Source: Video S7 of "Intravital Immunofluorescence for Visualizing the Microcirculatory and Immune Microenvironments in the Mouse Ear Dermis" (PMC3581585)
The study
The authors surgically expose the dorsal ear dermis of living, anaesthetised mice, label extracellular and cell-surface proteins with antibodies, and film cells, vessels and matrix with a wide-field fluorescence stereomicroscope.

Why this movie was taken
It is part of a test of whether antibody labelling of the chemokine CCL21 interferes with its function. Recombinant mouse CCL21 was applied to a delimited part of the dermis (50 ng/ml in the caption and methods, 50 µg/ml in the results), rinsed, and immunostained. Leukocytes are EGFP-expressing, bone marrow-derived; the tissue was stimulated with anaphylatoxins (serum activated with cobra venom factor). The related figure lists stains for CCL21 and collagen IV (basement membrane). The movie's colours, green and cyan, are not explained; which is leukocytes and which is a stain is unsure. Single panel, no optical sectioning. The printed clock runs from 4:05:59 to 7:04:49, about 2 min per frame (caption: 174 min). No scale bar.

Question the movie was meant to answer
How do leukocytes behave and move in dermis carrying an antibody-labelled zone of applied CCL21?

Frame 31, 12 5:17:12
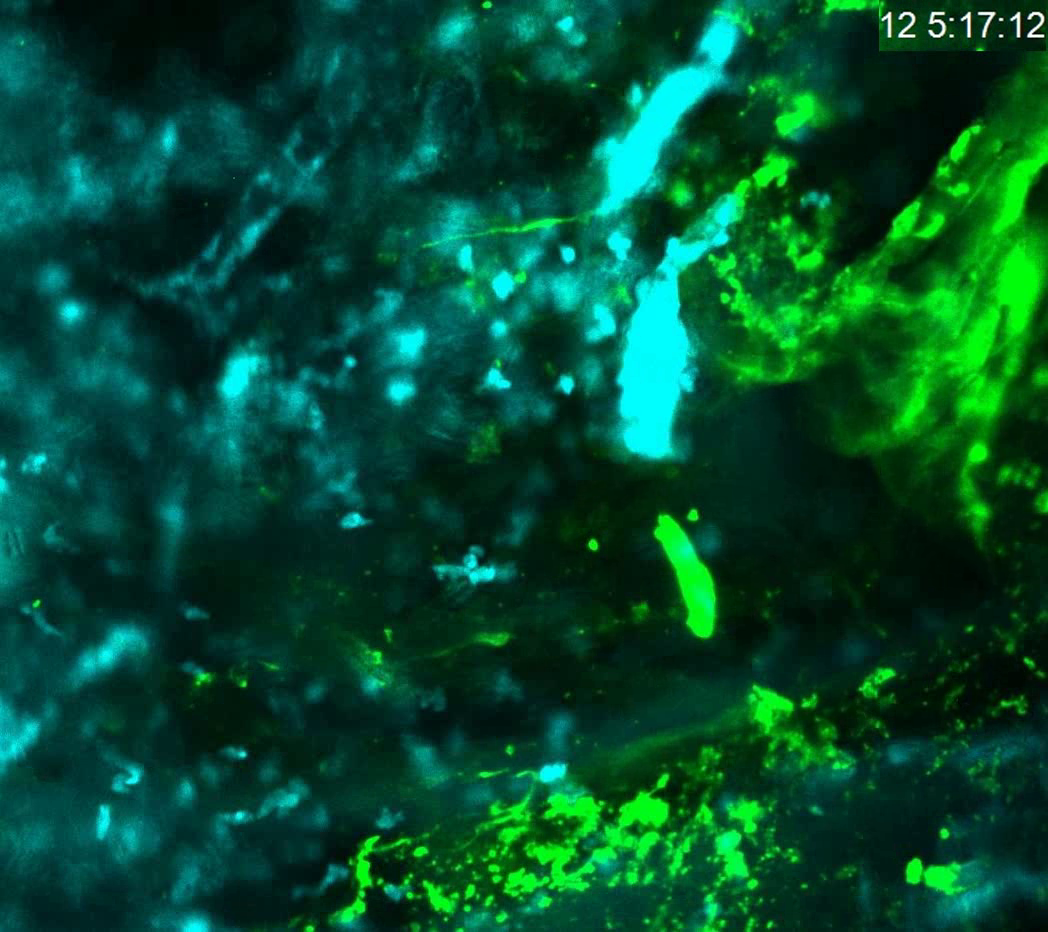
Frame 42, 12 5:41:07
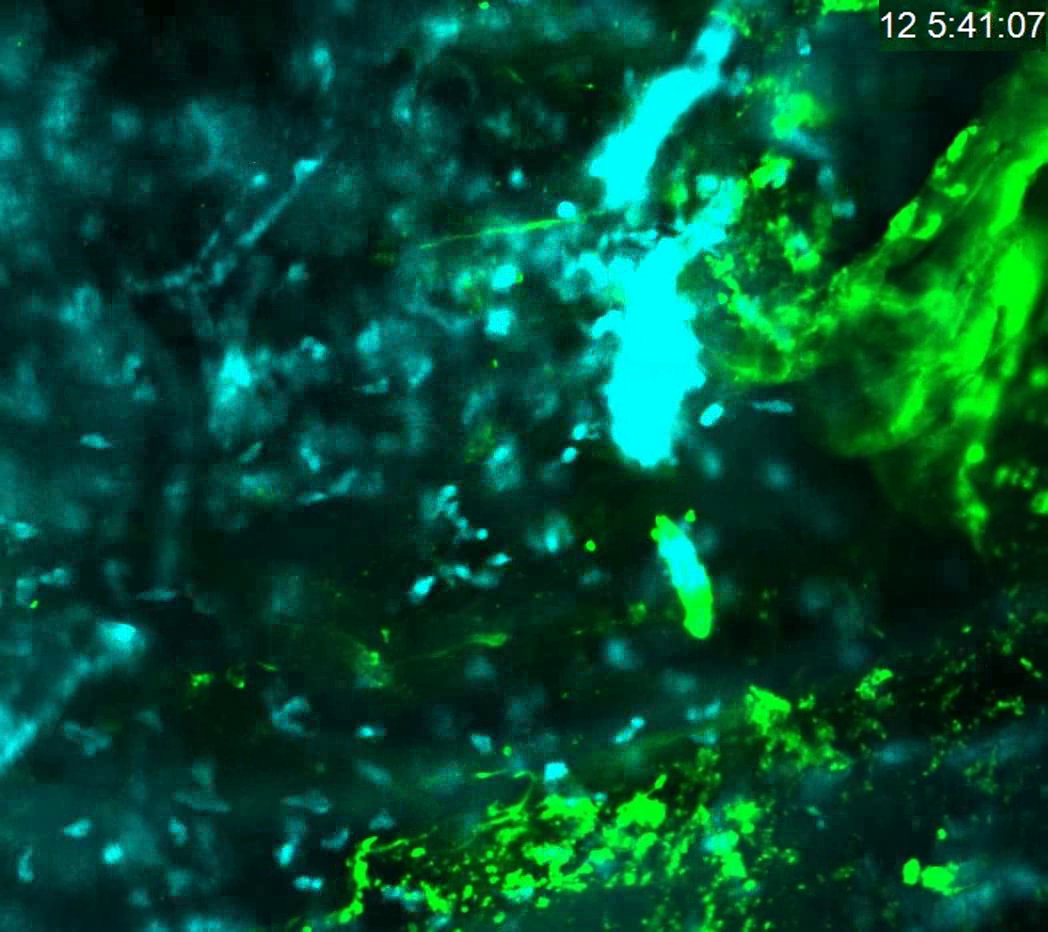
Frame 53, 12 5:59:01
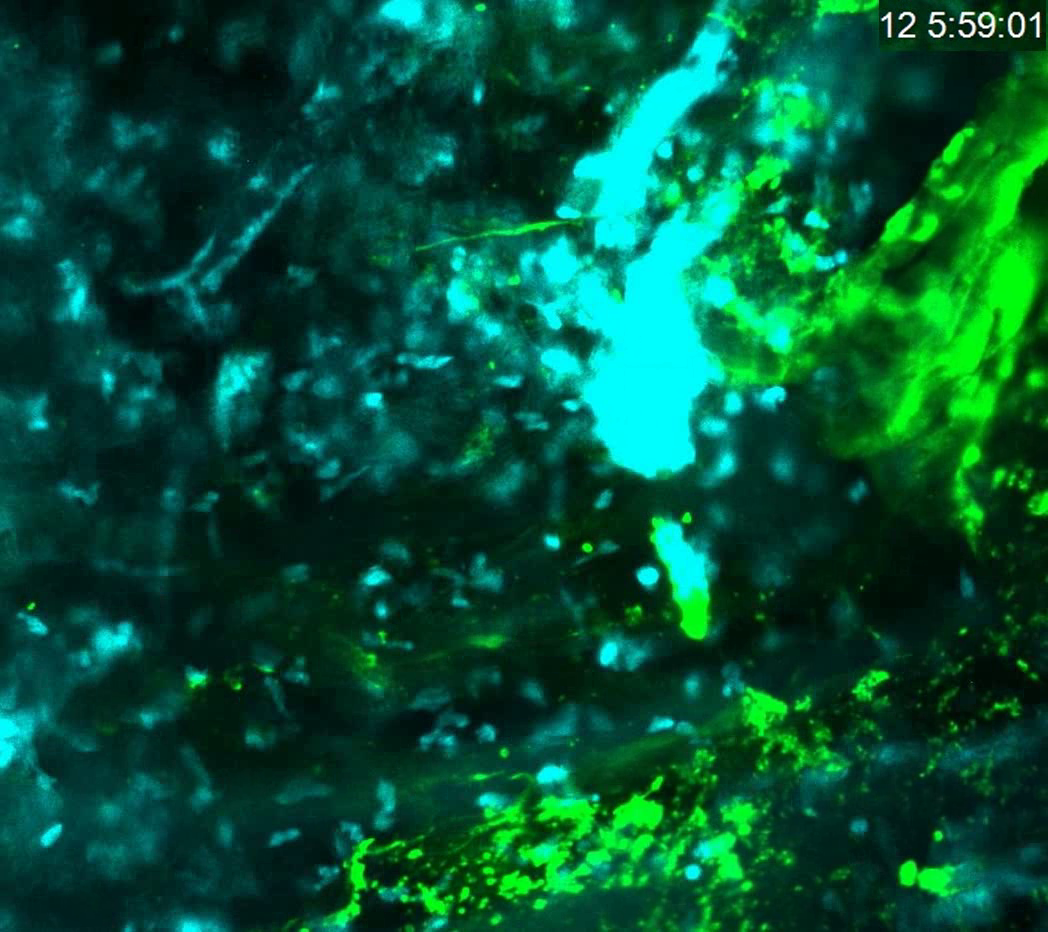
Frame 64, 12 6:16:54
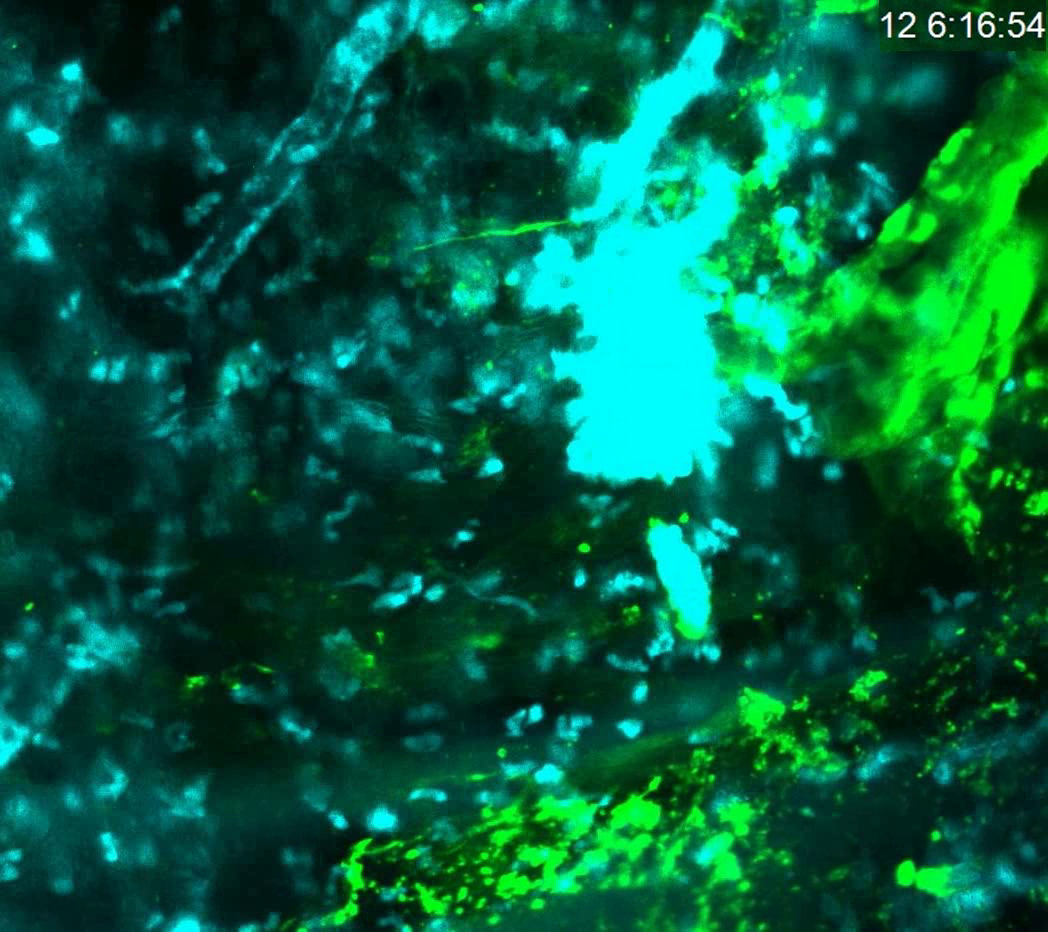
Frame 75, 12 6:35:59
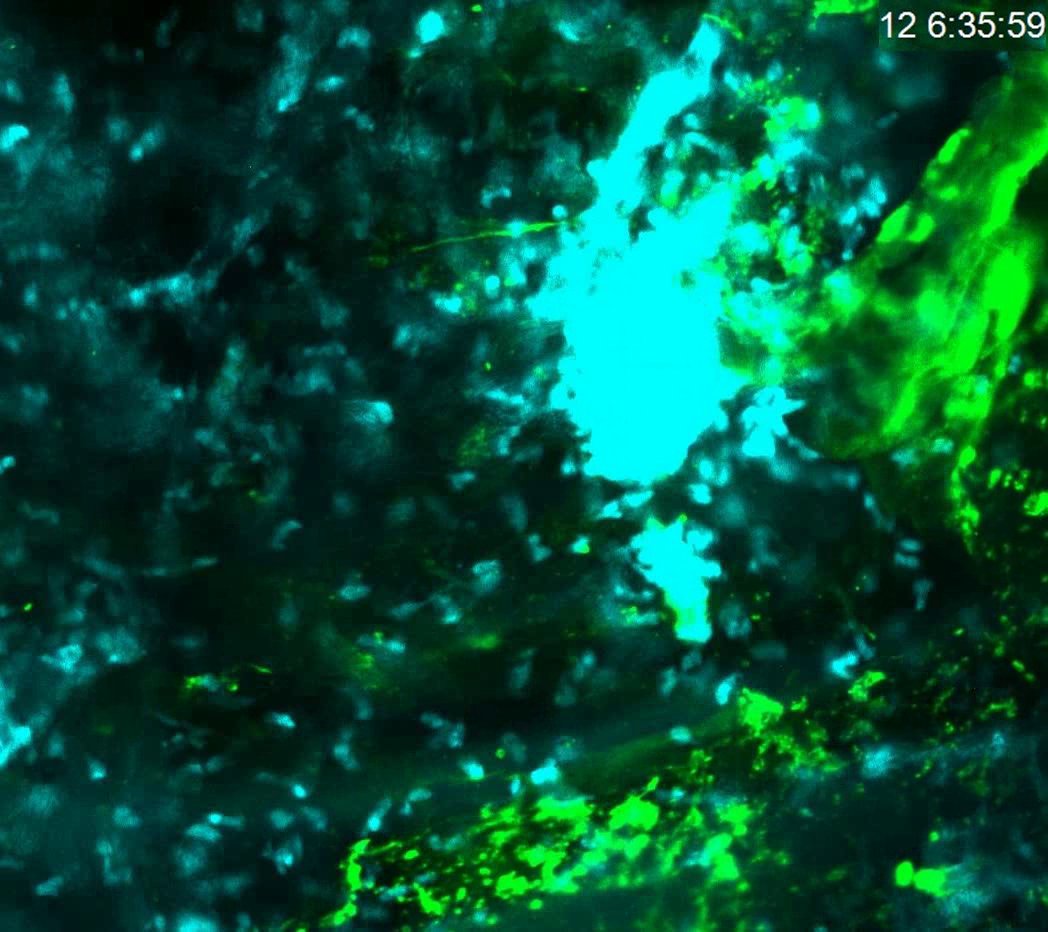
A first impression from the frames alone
Leukocytes progressively coat a solid stained rod and then turn over on it. Frames: first contact is at frames 26 to 27; leukocyte signal covers much of the upper part by frame 42 and most of the rod by frame 64, then the coat becomes lobed, narrows, bristles and spreads again to frame 89. This spatially restricted coating is the clearest case of cells gathering on a stained object separate from the tube. Inference: the rod may present CCL21 or trapped anaphylatoxin, or it may be a hair fragment or fibre coated as a foreign body, with antibody merely stuck to it.

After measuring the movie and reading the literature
White blood cells steadily cover one stained rod
In inflamed living mouse ear skin, white blood cells gradually covered one bright rod about 65 micrometres long over two hours; only 4 of 14 large chemokine-stained objects in the view were covered like this, all close to one big cell cluster, so the cause remains open.

One rod in one movie becomes covered by leukocytes; that part is solid. The rod is about 65 by 19 micrometres by a scale I inferred from the figure bar. At the start it is brightly CCL21-stained and free of leukocyte signal. A cell touches it at frame 26 and overlies it at frame 27. Coverage reaches 0.48 in frames 42-53, 0.87 in 63-70 and 0.95 at the end. Rod-shaped masks elsewhere reach at most 0.35 late, though 0.47 in frames 42-53, so the early part alone would be weaker evidence. Drift correction and threshold do not change the result.

Filling begins in the upper-middle, pauses for about ten frames at a border above the lower third, and resumes. Until frame 53 signal keeps mostly to the rod outline, then spreads. A surface coat, a filled hollow stub and a half-buried object would look alike here. 'Turns over' is supported only as a changing outline: the coat is saturated and cells cannot be followed.

Cause is untested. No CCL21-free, isotype or receptor-deficient preparation exists. I counted all large stained objects: 4 of 14 ended at least half covered and 9 of 14 under one tenth. Coverage did not follow green level, which is clipped, but it strongly followed closeness to the main aggregate. This cuts both ways. It shows that visible stain is not sufficient across the field, yet the bare objects may simply have been out of reach. Near the aggregate, 4 of 5 stained objects were covered, against 0.12 for unstained tissue at the rod's distance, which favours a role for the stained object itself. On the other side, the main aggregate began by filling an elongated structure whose lower part was barely greener than tissue, before the rod filled.

My preferred account, an inference at about one half, is ordinary inflammatory clustering on a damaged, foreign or appendage-like object close to a growing cluster. CCL21 attraction keeps about one quarter. Similar clustering is published around Alum deposits in mouse ear, the nearest paper I opened besides the source, and at hair follicles.

The paper pictures this rod bare and then covered in Figure 5c, without comment in the passages read, and presents the field as migration towards CCL21. Its '30 min' panel looks like about 80-95 min on the movie clock, a point for anyone reusing the timing.

The finding is real and modest. Sectioned imaging and a CCL21-free preparation would decide it.

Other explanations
1. CCL21 held on the rod drew the cells (authors' general reading): ~25%, raised after a check. For: rod strongly stained, covered 0.97 versus 0.12 in distance-matched unstained tissue; 4 of 5 stained objects near the aggregate covered. Against: 9 of 14 large stained objects <0.1 covered, 19 of 30 small ones <0.1 (5 of 30 >=0.5); a weakly stained column filled first. Needed and missing: CCL21-free control.
2. Cells entered a hollow structure (vessel stub, follicle canal): ~15%. For: signal follows the outline to about frame 53 with a sharp lower border. Against: cells cross the rod's side at frames 26-27 and 34-38. A thin or half-buried coat looks the same in projection.
3. Cells above or below by chance: ~5%. Against: late sham maximum 0.35 versus 0.95. But the frame 42-53 comparison (0.48 vs 0.47) alone would not exclude it.
4. Optical or display effect: ~5% for the main event. The early faint glow inside the rod (frames 20-31) ends at its edge and may be scatter or a defocused cell. It cannot explain the later cell-shaped coat.
5. Overflow from the main aggregate: low for the start (gap 0.00 at sampled frames to 58; rod not part of the aggregate even late), possible as a later contribution (gap up to 0.39).

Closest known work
PMC3581585 (opened): same movie; reports leukocyte migration to the CCL21-treated zone and pictures the covered rod without discussing it.
Nearest other paper: PMC5604741 (opened in passages): neutrophils in mouse ear migrate to and cluster around labelled Alum deposits within 2 h. Same tissue, time scale and clustering on a foreign deposit; differs in material, no CCL21, neutrophils identified.
PMC11971313 (opened in passages): dermal neutrophils form clusters at hair follicles within 3 h in contact dermatitis; follicles identified, different stimulus.
PMC6899018 (opened in passages): neutrophils and macrophages near sutures in zebrafish, over days.
PMC11189170 (opened in passages): neutrophils near a bone pin.
PMC3879961: tried, not available. PMC7946817: abstract only.
Left as new: only that this one antibody-stained, unidentified rod was covered in this way; no new principle.

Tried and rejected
Claim that bare stained objects argue strongly against CCL21: withdrawn after a check, because coverage tracks distance to the main aggregate (rho -0.73) and local cell supply (rho 0.68). Bleed-through: rejected for the rod. First rod mask was truncated and redrawn. Drift and threshold: result holds. Strict top-to-bottom filling: dropped, it starts upper-middle. Cell turnover: not resolvable; gain/loss cannot separate coat cells from passers-by.

